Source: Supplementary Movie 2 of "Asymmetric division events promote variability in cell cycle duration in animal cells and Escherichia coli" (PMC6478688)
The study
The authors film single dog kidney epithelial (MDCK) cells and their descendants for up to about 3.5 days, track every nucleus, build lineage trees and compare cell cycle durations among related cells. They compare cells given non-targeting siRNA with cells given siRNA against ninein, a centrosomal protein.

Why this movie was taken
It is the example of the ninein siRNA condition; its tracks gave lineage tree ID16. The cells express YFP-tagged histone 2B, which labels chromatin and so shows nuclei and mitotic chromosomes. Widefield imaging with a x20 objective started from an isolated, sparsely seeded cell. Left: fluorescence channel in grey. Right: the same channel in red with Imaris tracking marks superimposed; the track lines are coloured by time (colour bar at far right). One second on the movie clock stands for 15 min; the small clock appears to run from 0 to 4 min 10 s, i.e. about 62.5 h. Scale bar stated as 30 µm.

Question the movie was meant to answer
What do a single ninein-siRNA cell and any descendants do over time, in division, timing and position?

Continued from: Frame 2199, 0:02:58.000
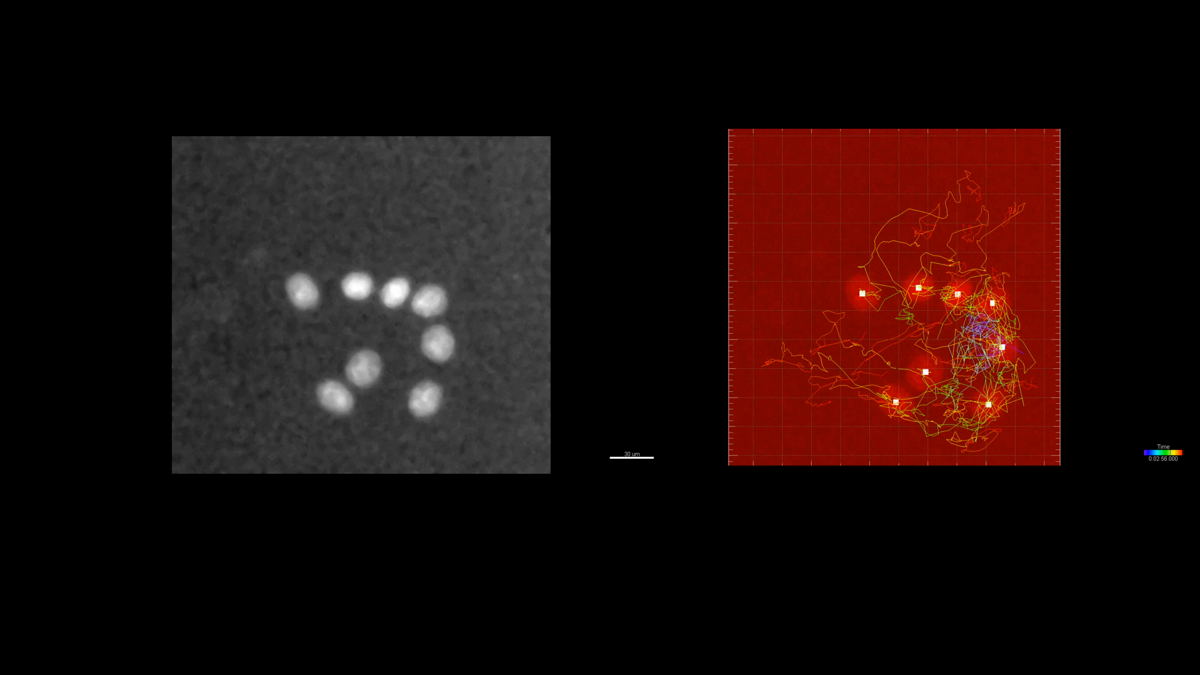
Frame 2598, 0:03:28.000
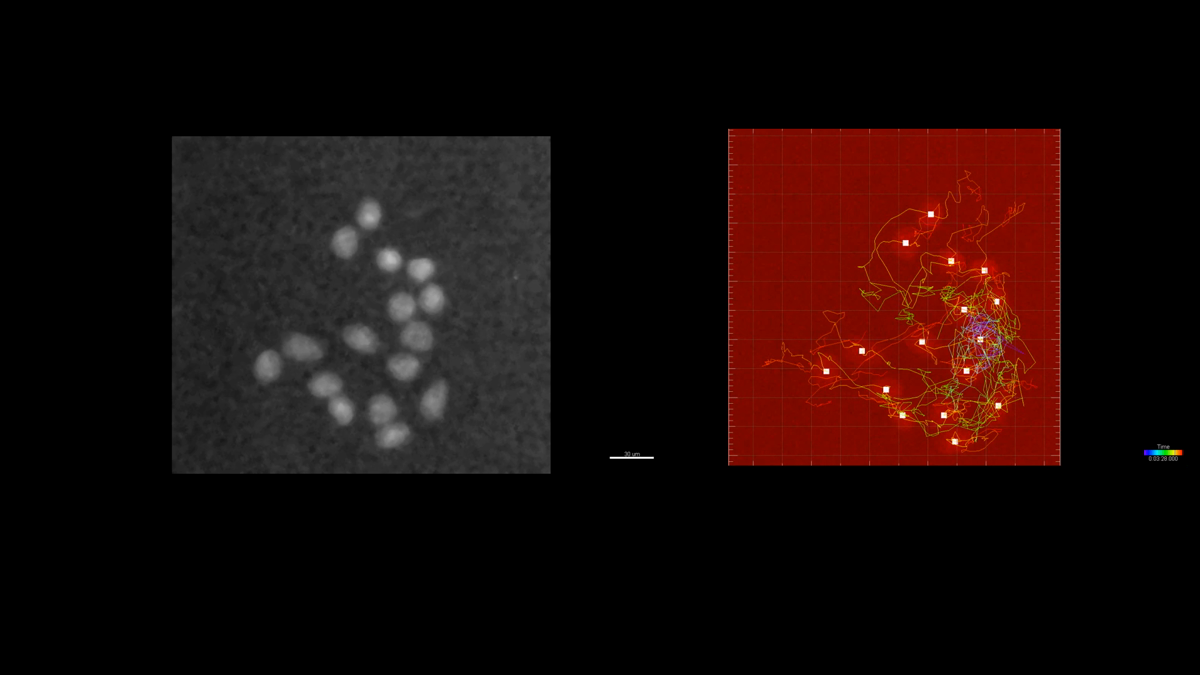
The family goes through its fourth round of division, from eight cells to sixteen. The two sisters that had not joined the procession divide first, by 44.75 and 45 h. On the arc, where bright bars are metaphase plates seen edge-on, the fourth cell from the tip divides by 45.5 h. The two behind it, sisters, follow by 46.75 and 47 h, then the tip cell and its compact neighbour, also sisters, both by 47.75 h. The other compact cell divides last, by 48.5 h, although it sits between early and late dividers. Cycles were roughly 12-16 h. Three of the four sister pairs divided within 15 min of each other, which fits inherited timing; the fourth pair differed by 3 h, so shared birth does not guarantee it. Position fits less well, since the last cell lies beside the first to divide on the arc.

Over the last 3.5 h all sixteen stay in interphase, probably G1, their chromatin enlarging and dimming as it decondenses and the cells flatten. The tip group stops advancing round the arc and spreads outward, while other daughters partly fill the hollow. No cell visibly dies or fails to segregate its chromatin despite the siRNA.

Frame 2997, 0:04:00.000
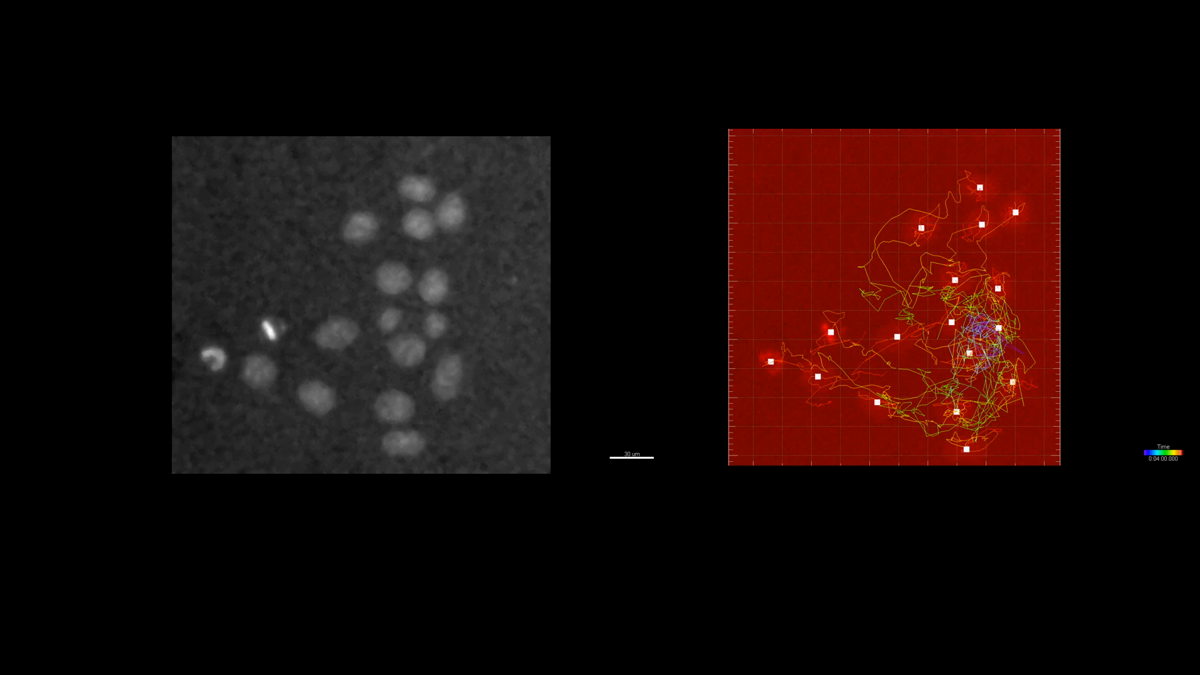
The family starts its fifth round of division while its outer cells spread. For about 6 h all sixteen stay in interphase, their H2B-marked nuclei broadening and dimming, consistent with growth and flattening. At 58.25 h one cell inside the cluster condenses its chromatin, by 58.5 h it holds an edge-on metaphase plate, and by 59 h it has split, leaving two small nuclei about 31-34 µm apart along the axis that plate predicted. That makes seventeen cells. Its cycle lasted about 13.5 h, and its sister is still in interphase.

Two outlying neighbours are now in mitosis: one has an edge-on plate, the other a bright horseshoe, probably a prometaphase ring or tilted plate. They are first cousins, born within 15 min of each other, and have stayed close, so shared ancestry and local conditions could both explain their near-synchrony. A faint smudge beside the plate could be unaligned chromosomes or blur. Thirteen other relatives remain in interphase, so timing is loosening.

Three of the four cells at one end shift roughly 30-45 µm, the fourth about 14 µm, opening a gap from about 21 to 40 µm, while the mitotic pair's side also moves outward. Contacts there are probably stretched or lost, but without controls ninein's part stays open.

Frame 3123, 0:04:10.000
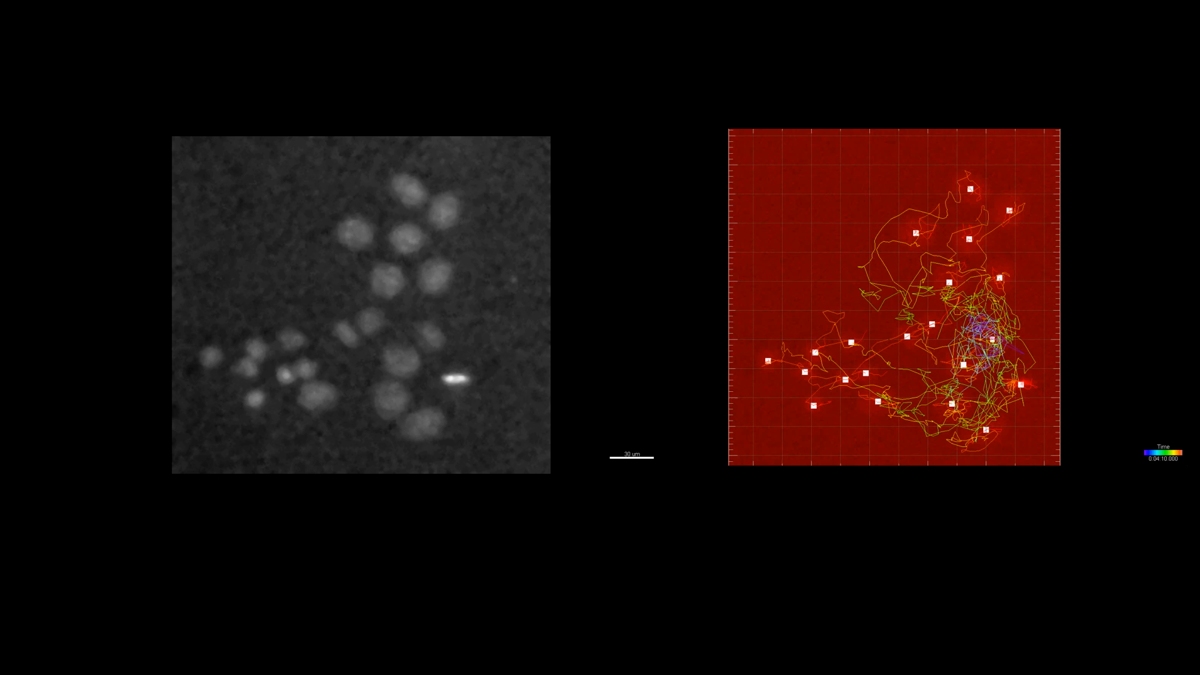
The fifth round of division gathers pace on the mitotic pair's side, taking the family from seventeen to 21 cells. The horseshoe resolves into an edge-on metaphase plate, and both neighbours have segregated their H2B-marked chromatin by 61.25 h. The first had held its plate for at least an hour, longer than earlier plates here, but left no visible lagging chromatin. Two cells further in then form plates and divide by 62 h; another, at the opposite edge, ends in metaphase. The four new cycles lasted about 16.25-17.25 h.

All four dividers are granddaughters of one cell, two pairs of sisters, and each sister pair divides within 45 min. The large nucleus beside them that stays in interphase belongs to another branch and was born about 2 h later, so inherited timing and birth order fit better than location. The metaphase cell is the sister of this round's first divider, at least 3.5 h behind it, so sisters can also drift apart.

The adjacent spindles push daughters towards each other, so the closest new nuclei, about 14 µm apart, come from different mothers, while sisters sit about 24-33 µm apart. Proximity would therefore mislead about kinship.

The gap to the four outlying cells narrows to about 31 µm, weakening my suggestion of lost contact. Every completed division is two-way and no death is visible, but residual ninein is unmeasured and controls are absent.

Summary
A lone MDCK cell given ninein siRNA proliferated into a motile family of 21, followed through H2B-marked chromatin. The founder crawled at about 4-5 µm/h, then divided at about 5.75 h. Its daughters stayed paired, rocking and at times circling each other, and divided by 21.25 and 21.75 h. The next rounds came at 32-34.75 h (eight cells) and 44.75-48.5 h (sixteen). In the fifth, from 59 h, five cells had divided by 62.5 h, one was in metaphase and ten were in interphase. In each cycle chromatin condensed, aligned where plates were resolved, segregated in two and decondensed as nuclei enlarged, probably with growth and flattening. Cycles lasted roughly 11-17 h. Timing within a generation loosened from half an hour to almost 4 h, as expected when small differences accumulate.

The family went from a tight cluster to an open arc, then a loose, branched patch about 185 µm across. Crawling against cadherin adhesion probably explains this, but membranes, junctions and centrosomes were unseen.

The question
The movie answers this partly. It clearly shows that this cell and its descendants kept dividing: all 20 completed divisions were two-way, with no visible death. Clocks 0:31, 1:35, 2:38 and 4:10 show two, four, eight and 21 nuclei. Sisters usually divided close together, within 45 min in eight of the ten pairs that could be judged; one pair differed by 3 h and another by at least 3.5 h. What ninein does remains unanswered: knockdown is unmeasured and centrosome age is invisible. The companion non-targeting family also divided two-way, reaching eight cells by about 36 h and roughly sixteen by about 53 h, so this family's pace is not obviously unusual, but one family of each kind cannot show or exclude an effect.

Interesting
First, from about 39.5 to 44 h, six of eight cells moved the same way round an arc, the tip cell about 40 µm. This could be adhesion-coupled leader-follower migration. The movement is clear, its mechanism a guess. Imaging E-cadherin and actin, then ablating the tip cell or blocking cadherin, would test it.

Second, neighbouring mothers dividing together repeatedly mixed kin. After 21.75 h the two close pairs were each of cousins, and at 61.25-62.5 h non-sisters lay about 14 µm apart while sisters sat 24-33 µm apart. Spindle orientation may therefore weaken proximity as a guide to ancestry. I am confident of these cases, not their generality. Comparing sister distances and division angles across many tracked families would test it.

Third, timing followed lineage and birth order more than place. The six cells that entered mitosis in the fifth round were the six born first in the fourth, all descended from one of the founder's two daughters. Elsewhere, cycle lengths are correlated among sisters and even cousins, explained by inherited size and cycle speed (PMC7018508). Here relatives also share birth time and surroundings, so I cannot separate the causes. FUCCI reporters with tracked lineages, plus micropatterns that control density, could.

